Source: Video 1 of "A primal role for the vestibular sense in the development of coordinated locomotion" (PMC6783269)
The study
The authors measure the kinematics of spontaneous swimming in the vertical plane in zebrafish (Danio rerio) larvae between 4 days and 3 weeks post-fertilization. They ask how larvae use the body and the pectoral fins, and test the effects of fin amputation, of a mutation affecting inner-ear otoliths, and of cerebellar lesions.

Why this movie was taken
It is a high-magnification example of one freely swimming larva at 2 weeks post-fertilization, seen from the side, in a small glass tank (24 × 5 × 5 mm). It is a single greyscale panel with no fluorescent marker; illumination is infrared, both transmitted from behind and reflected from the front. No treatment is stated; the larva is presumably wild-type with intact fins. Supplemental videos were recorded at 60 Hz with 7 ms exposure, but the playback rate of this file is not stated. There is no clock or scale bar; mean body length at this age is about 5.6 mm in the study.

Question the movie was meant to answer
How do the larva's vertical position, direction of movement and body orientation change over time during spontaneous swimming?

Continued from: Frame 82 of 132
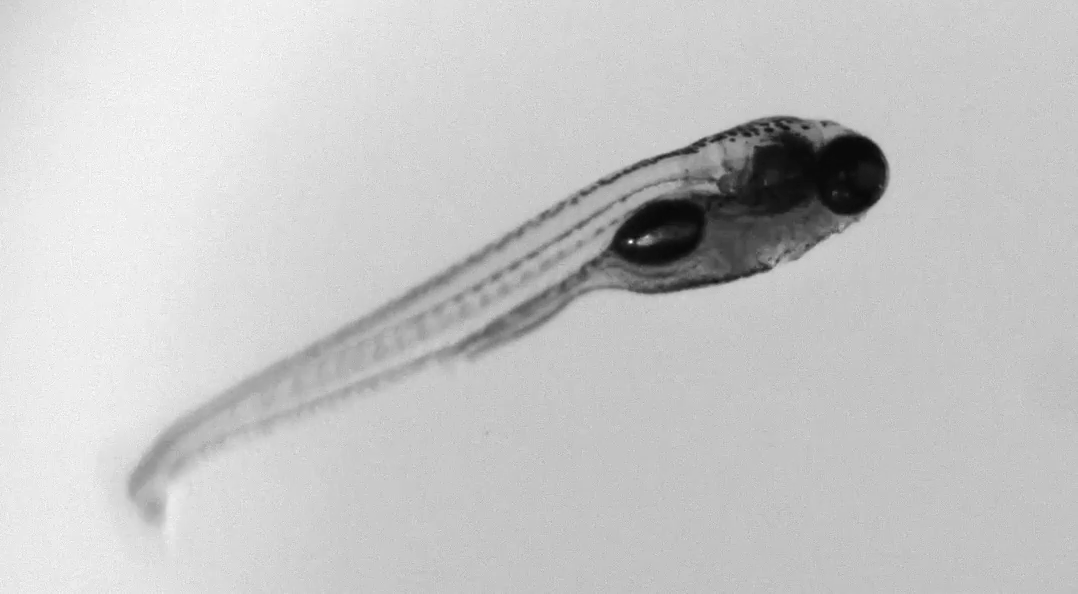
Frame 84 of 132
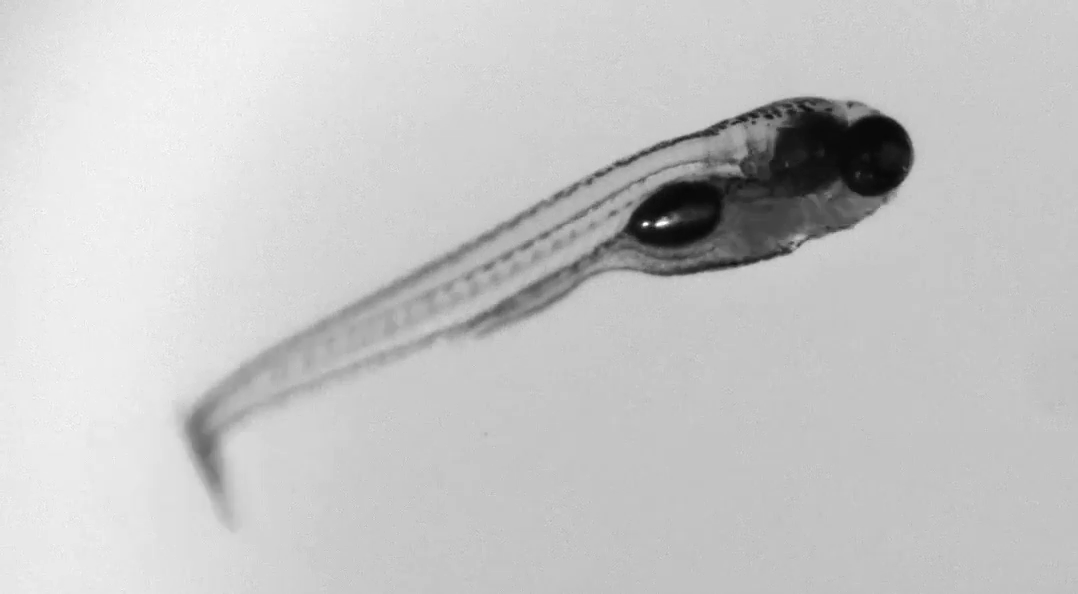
The larva now gains height from its third bout, rising first and surging forward a frame later. The tail end straightens and blurs at frame 83, then bends sharply again at frame 84, as expected from alternating left and right muscle contractions, although a side view foreshortens each stroke. The swim bladder rises by just under 1% of body length with almost no advance, then moves forward by about 2% while rising roughly another 1.5%. The nearby speck barely moves, so this is propulsion.

The climb averages about 45°, steeper than the body axis. A third rise before the main forward surge strengthens the case for lift from the pectoral fins, but no fin stroke is resolved, and sideways recoil or travel toward or away from the camera could mimic the sequence.

The head first rises more than the swim bladder, tipping the front up by roughly 1°, then loses this as the tail bends. That lasts too briefly to show an otolith-guided posture correction; side-to-side head motion could explain it. Faint streaks near the gills brighten again, keeping their link to bouts.

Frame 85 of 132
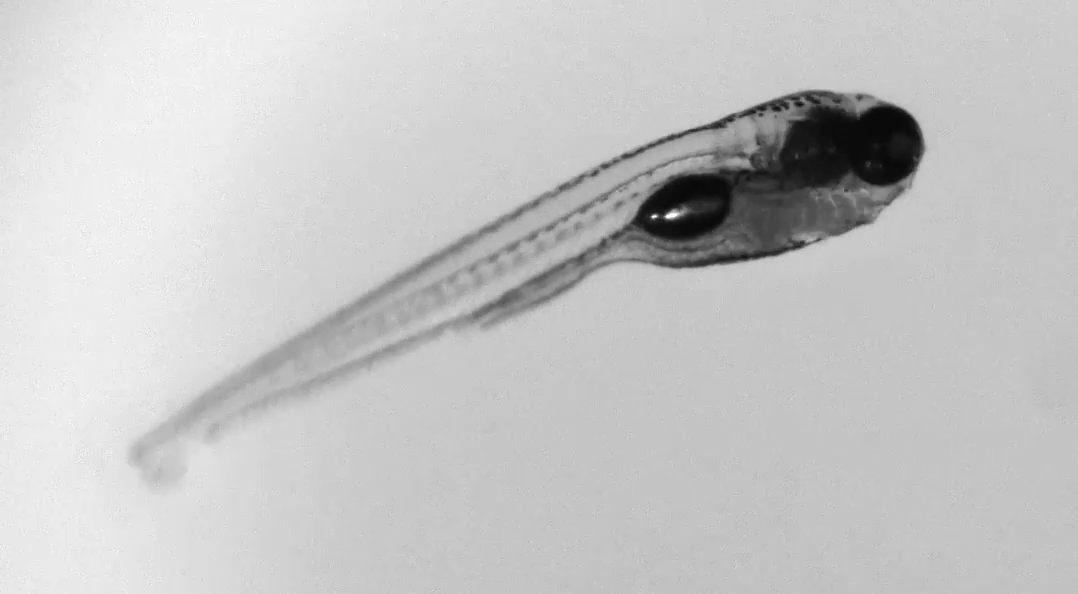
The larva carries its third bout forward as the last sharp tail bend straightens, consistent with the contracted side relaxing and the opposite side pulling the tail back through the water. The swim bladder advances by about 1% of body length and rises by just over 0.8%, about half the previous step, so the surge is already losing to drag. The path is still roughly 35–40°, much as in that step and steeper than the body axis of just over 20°. Upward movement leading and tail thrust following fits early pectoral-fin lift, although no fin stroke is resolved.

The head rises slightly more than the swim bladder, regaining about half a degree of nose-up tilt. It also moves marginally farther ahead, so an unwinding sideways turn could again explain part of this. The small tail-tip curl returns as the trunk straightens, supporting its reading as the tail fin's resting outline.

The throat deepens markedly in this frame, and bright streaks show between the gill arches. As in the first two bouts, this fits the floor of the mouth and gill chamber dropping just after the tail beat.

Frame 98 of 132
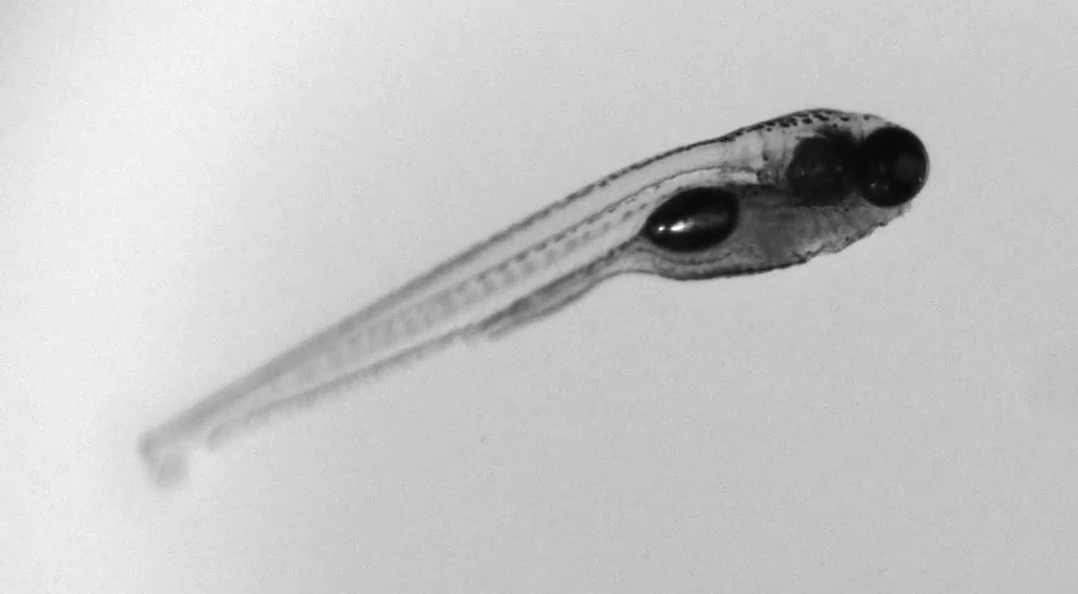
The larva has already spent its third bout and is back in passive descent, with the nose tipping down once more. The last of the thrust carries the swim bladder forward by a little over 0.5% of body length and up by slightly less by frame 87. Drag probably then stops it, since forward travel ceases and no further tail beat appears.

From about frame 89 the swim bladder sinks by nearly 2% of body length and the head by just over 2%, while the tail tip barely drops, costing a little under 1° of pitch. Drift could add to the sinking but would not readily produce this uneven fall. The head-to-swim-bladder distance hardly changes, so a sideways head turn is an unlikely cause of the tipping. A third repeat strengthens the case for a passive nose-down torque, with pitch now near 20°.

The throat stays deepened to about frame 88 and then recedes slowly as the streaks between the gill arches fade. The swim bladder's glint does not shift, so a relaxing mouth floor or gill chamber explains this better than a return from roll; no fin stroke is resolved.

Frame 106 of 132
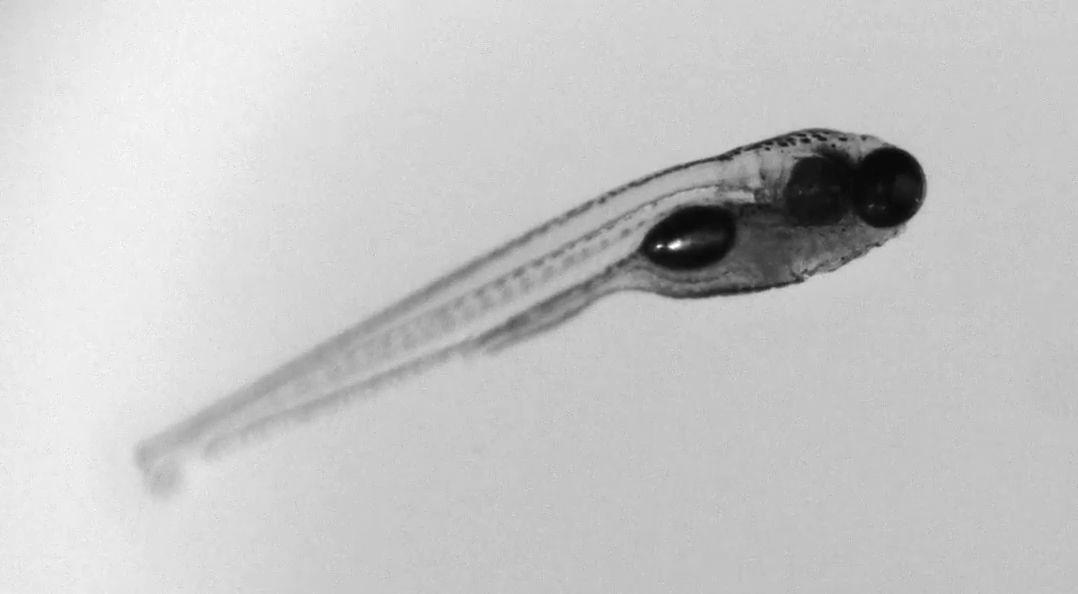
The larva stays in its passive descent after the third bout, sinking at a steady pace while its nose continues to tip down. The swim bladder drops by about 2% of body length in even steps, close to the rate of earlier descents, and keeps its outline. This suggests that drag still balances a small, constant excess weight, though shared water drift cannot be separated here.

The head falls by slightly more than the swim bladder and the tail tip by only about half as much, removing a bit under 1° of pitch. The trunk stays straight, with no tail beat or resolvable fin stroke, so passive nose-down torque remains the best explanation.

Pitch is now slightly under 20°, apparently lower than when the earlier bouts began, yet no bout has started. That weakly argues against a single fixed posture threshold. The wait, roughly 25 frames since the last onset, is still within the earlier spacing of about 30, so an internal rhythm or a combined trigger remains possible.

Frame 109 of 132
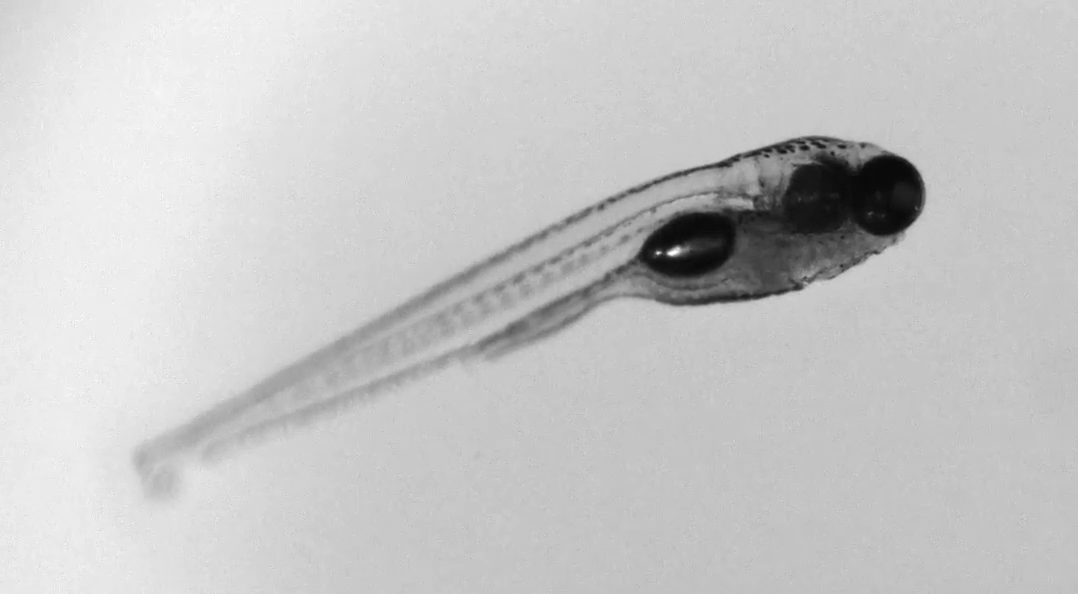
The larva is still sinking passively between bouts, and it shows no sign of preparing the next one. The swim bladder drops by just under 1% of body length in even steps, matching the earlier rate and keeping its outline, so neither buoyancy nor drag appears to have changed. The trunk stays straight, the head neither advances nor recoils, and no fin stroke can be resolved.

The head falls slightly more than the swim bladder and the tail tip clearly less, lowering pitch by perhaps another third of a degree. That small change means little alone, but it continues the tipping attributed to a passive nose-down torque.

About 27 frames have now passed since the last bout began. The larva is therefore close to the earlier spacing of about 30 frames: a bout within the next few would fit an internal rhythm, whereas a long delay would weaken it. Otolith hair cells probably still report the growing tilt, but no correction is visible.

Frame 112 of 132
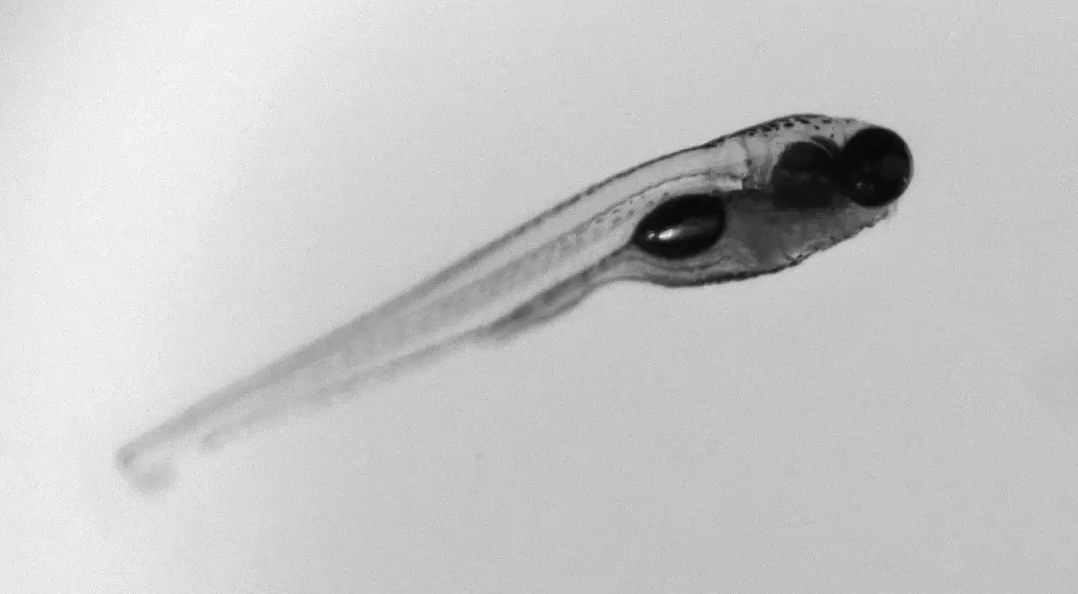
The larva ends its descent with a fourth bout, lifting its head and trunk before any forward surge. The swim bladder rises by about 2% of body length in even steps and slips tailward by about 1%, mostly at frame 110, while the trunk still looks straight. The hind trunk bends sharply only at frame 111 and has straightened by frame 112, without regaining that distance. A rise before the visible bend strengthens the case for pectoral-fin lift, and a fin stroke might also push the body back. However, no fin stroke is resolved, and early tail recoil could fall between exposures.

The head climbs furthest, tipping the front up by nearly 3° and the whole body by somewhat under 2°. The head-to-swim-bladder distance shortens by only 1–3%, which suggests a slight sideways turn, but a turn alone would not raise the head above the swim bladder, so most of this is probably real nose-up rotation.

This onset, about 28 frames after the last, fits a regular internal rhythm. Its lower starting pitch further weakens a single fixed posture threshold, though otolith signals could still shape the correction.

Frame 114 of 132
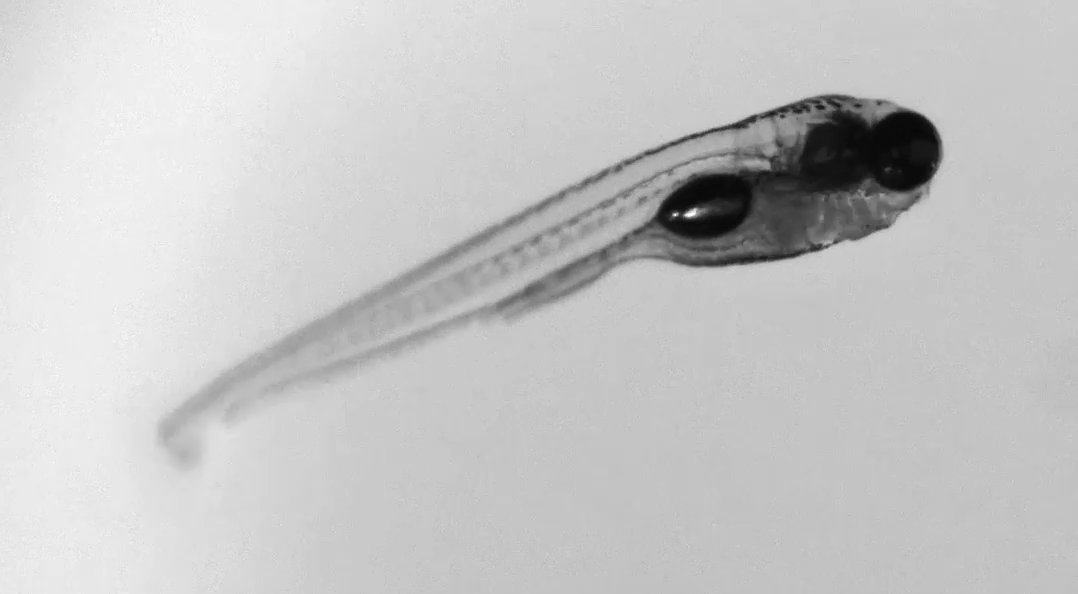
The larva now converts its fourth bout into forward travel, with a second tail bend supplying most of the push. The hind trunk flexes sharply at frame 113 and has straightened by frame 114, as expected from alternating left and right muscle contractions, although the side being contracted cannot be told here. The swim bladder advances by about 2% of body length and rises by over 1.5%, then makes half that step in the next frame, so the surge is probably already losing to drag.

The path climbs at close to 40° while the body axis is only just above 20°. Lift beyond tail thrust, probably from the pectoral fins, would explain this, but no fin stroke is resolved. Streaks near the gills brighten again, as in earlier bouts.

The head rises less than the swim bladder as the tail bends, so the front loses roughly 1.5° of its nose-up tilt; part of the rotation I called real at frame 112 was therefore transient. Whole-body pitch hardly changes, leaving some correction possible.

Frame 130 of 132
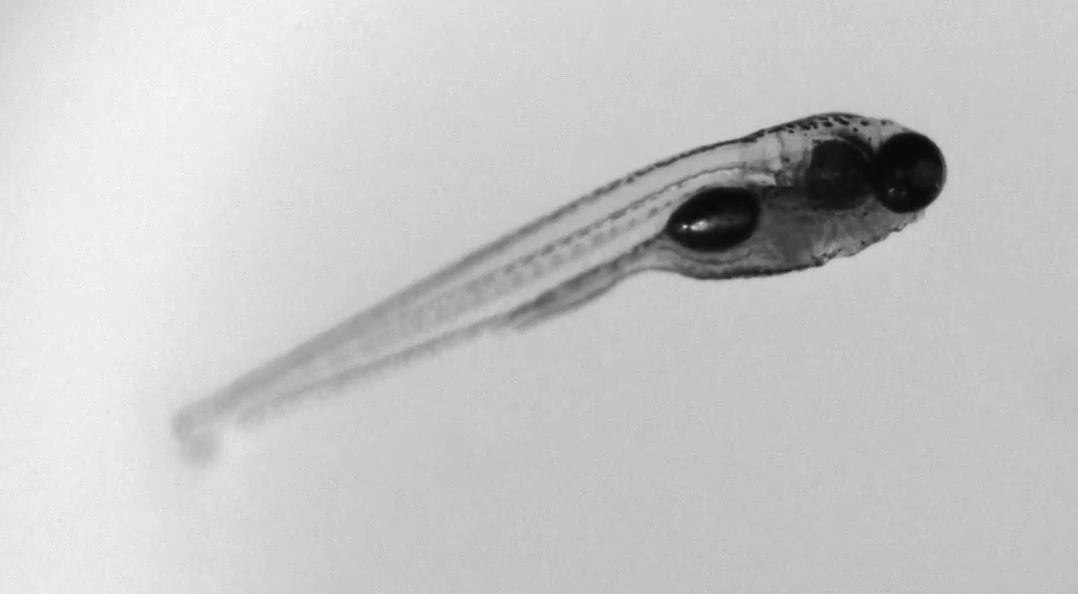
The larva coasts out of its fourth bout and returns to passive sinking, and the nose-up posture gives way again. The last thrust carries the swim bladder forward by only about 0.5–1% of body length before travel stops around frame 119, as expected if drag quickly halts this small animal. The tail tip lifts slightly over the same frames, so some early loss of pitch may be the tail settling after its stroke.

The swim bladder then sinks by about 2% and the head by about 2.5%, while the tail tip drops far less. The head-to-swim-bladder distance stays nearly constant, favouring real passive rotation. Pitch ends near 18–19°, so any correction from this bout was brief, and otolith-sensed tilt has not triggered another bout.

The throat is deepest at about frames 115–116, then recedes as the streaks between the gill arches fade by about frame 119–122. This makes the expansion a feature of all four bouts, most simply a dropping of the mouth floor and gill chamber. Only 20 frames have passed since onset, so the movie will probably end before the roughly 30-frame rhythm can be tested again.

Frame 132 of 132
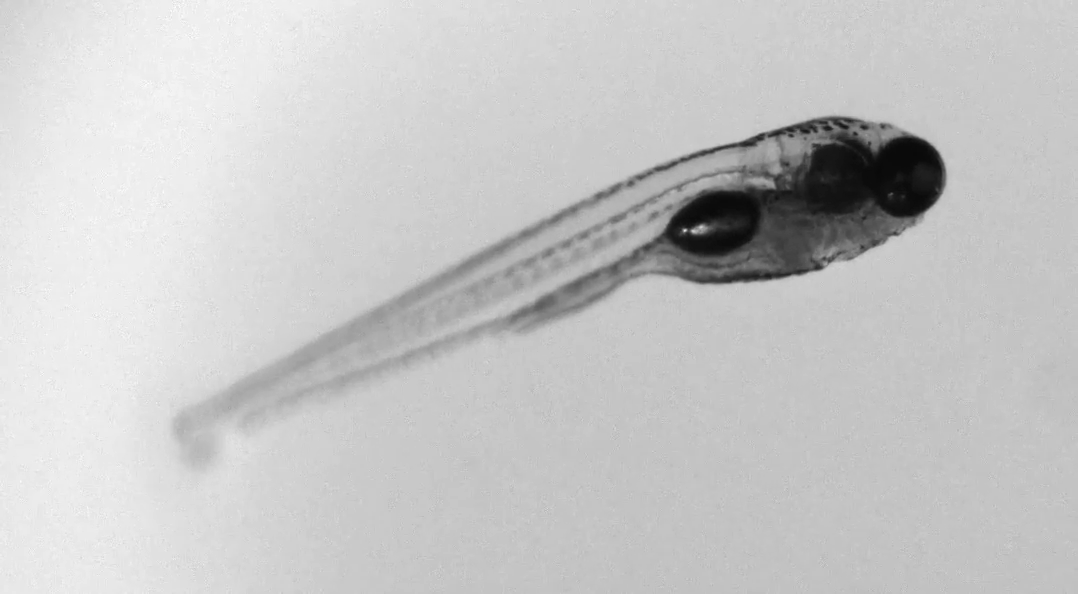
The larva ends the movie still sinking passively, with no fifth bout begun. The head and swim bladder each fall by about 0.5% of body length in two even steps while the tail tip barely moves. This small further loss of pitch continues the nose-down tipping seen in every glide. The trunk stays straight and no fin stroke is resolved. At about 22 frames since the last onset, this quiet does not test the roughly 30-frame rhythm.

Over the whole movie, four short bouts regained much of the height lost between them, each along a path steeper than the body axis. That fits pectoral-fin lift added to tail thrust, but fin amputation would be needed to show it. Pitch fell from about 25° to 18–19°, so the bouts only partly offset the passive torque. Any otolith-guided or cerebellar control of this coordination remains an inference here.

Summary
The larva alternates passive sinking with brief swim bouts. Between bouts the trunk is straight and the swim bladder settles steadily. The head falls fastest and the tail least, which fits slight excess weight plus the nose-down torque known in larval zebrafish, where buoyancy acts behind the centre of mass (PMC13678715). Bouts begin near frames 22, 52, 82 and 110. In each, the hind trunk bends and straightens, presumably through alternating left and right muscle contractions, and the body lifts with a slight backward slip, then surges forward. Just after the tail beat the throat deepens for some frames. Drag apparently stops the animal within about 10 frames, and sinking resumes. Real intervals are uncertain; 30 frames would be half a second if every frame is one 60 Hz exposure.

By frame 132 the swim bladder has advanced about 8% of body length but lies about 4% lower, so the bouts recovered roughly four-fifths of the lost height. Some of this descent may be drift: a speck in the water sank further by frame 72. However, the speck pauses whenever the larva climbs, so it probably rides in water the larva moves. Fin lift, otolith sensing and cerebellar coordination are inferred, not seen.

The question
The movie answers it partly. Vertical position follows a sawtooth: slow descent (frames 1–21, 29–51, 60–81, 89–109, 119–132) interrupted by climbs (22–28, 52–59, 82–88, 110–118). From start to end of a bout the path is up and forward at roughly 45–65°: nearly vertical or slightly backward at first, then about 35–45° in the main surge, steeper than the 20–25° body axis. Apparent pitch falls from about 24–25° to 18–19°, with only brief nose-up gains at bouts.

Apparent body length also shrinks by about 14%, beginning with a lasting sideways head turn at the first bout and continuing slowly while coasting. Such obliquity inflates apparent pitch, so the true decline may be larger. It alone would not explain the backward, upward starts. Fin lift is the likeliest cause: in other work larvae climb by adding fin lift to trunk thrust, and fin loss shows that contribution (PMC10592459).

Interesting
1. The swim bladder slips tailward by about 0.5–1% of body length as every bout starts, and at bout 4 it rises before the trunk visibly bends. In a companion movie of a two-week larva seen along its long axis, both pectoral fins swing out and the head rises while the tail is still straight, in all five bouts. A similar fin stroke could lift this larva and push it back, although tail recoil between exposures remains possible. Confidence is fairly high for the slip and moderate for fins. High-speed side and top views, with fins intact or removed, would test it.

2. Bouts start about 28–30 frames apart although the last starts at a lower pitch. This could reflect an internal rhythm, or a trigger other than one fixed posture threshold. The companion larva is less regular, at about 22–31 frames. With only three intervals, confidence is low. Long recordings relating interval to pitch, including larvae with altered buoyancy, would test it.

3. The throat deepens by about 13–20% just after each tail beat, with bright streaks between the gill arches, and recedes over 10–20 frames. The swim bladder's glint stays put, so body roll is unlikely. A breathing or suction stroke that lowers the mouth floor is the simplest reading; no prey is seen, and folded fins could add to the streaks. Confidence is high that it tracks bouts and moderate on its identity. High-speed close-ups of the jaw and gill cover, or dye near the mouth, would distinguish these.

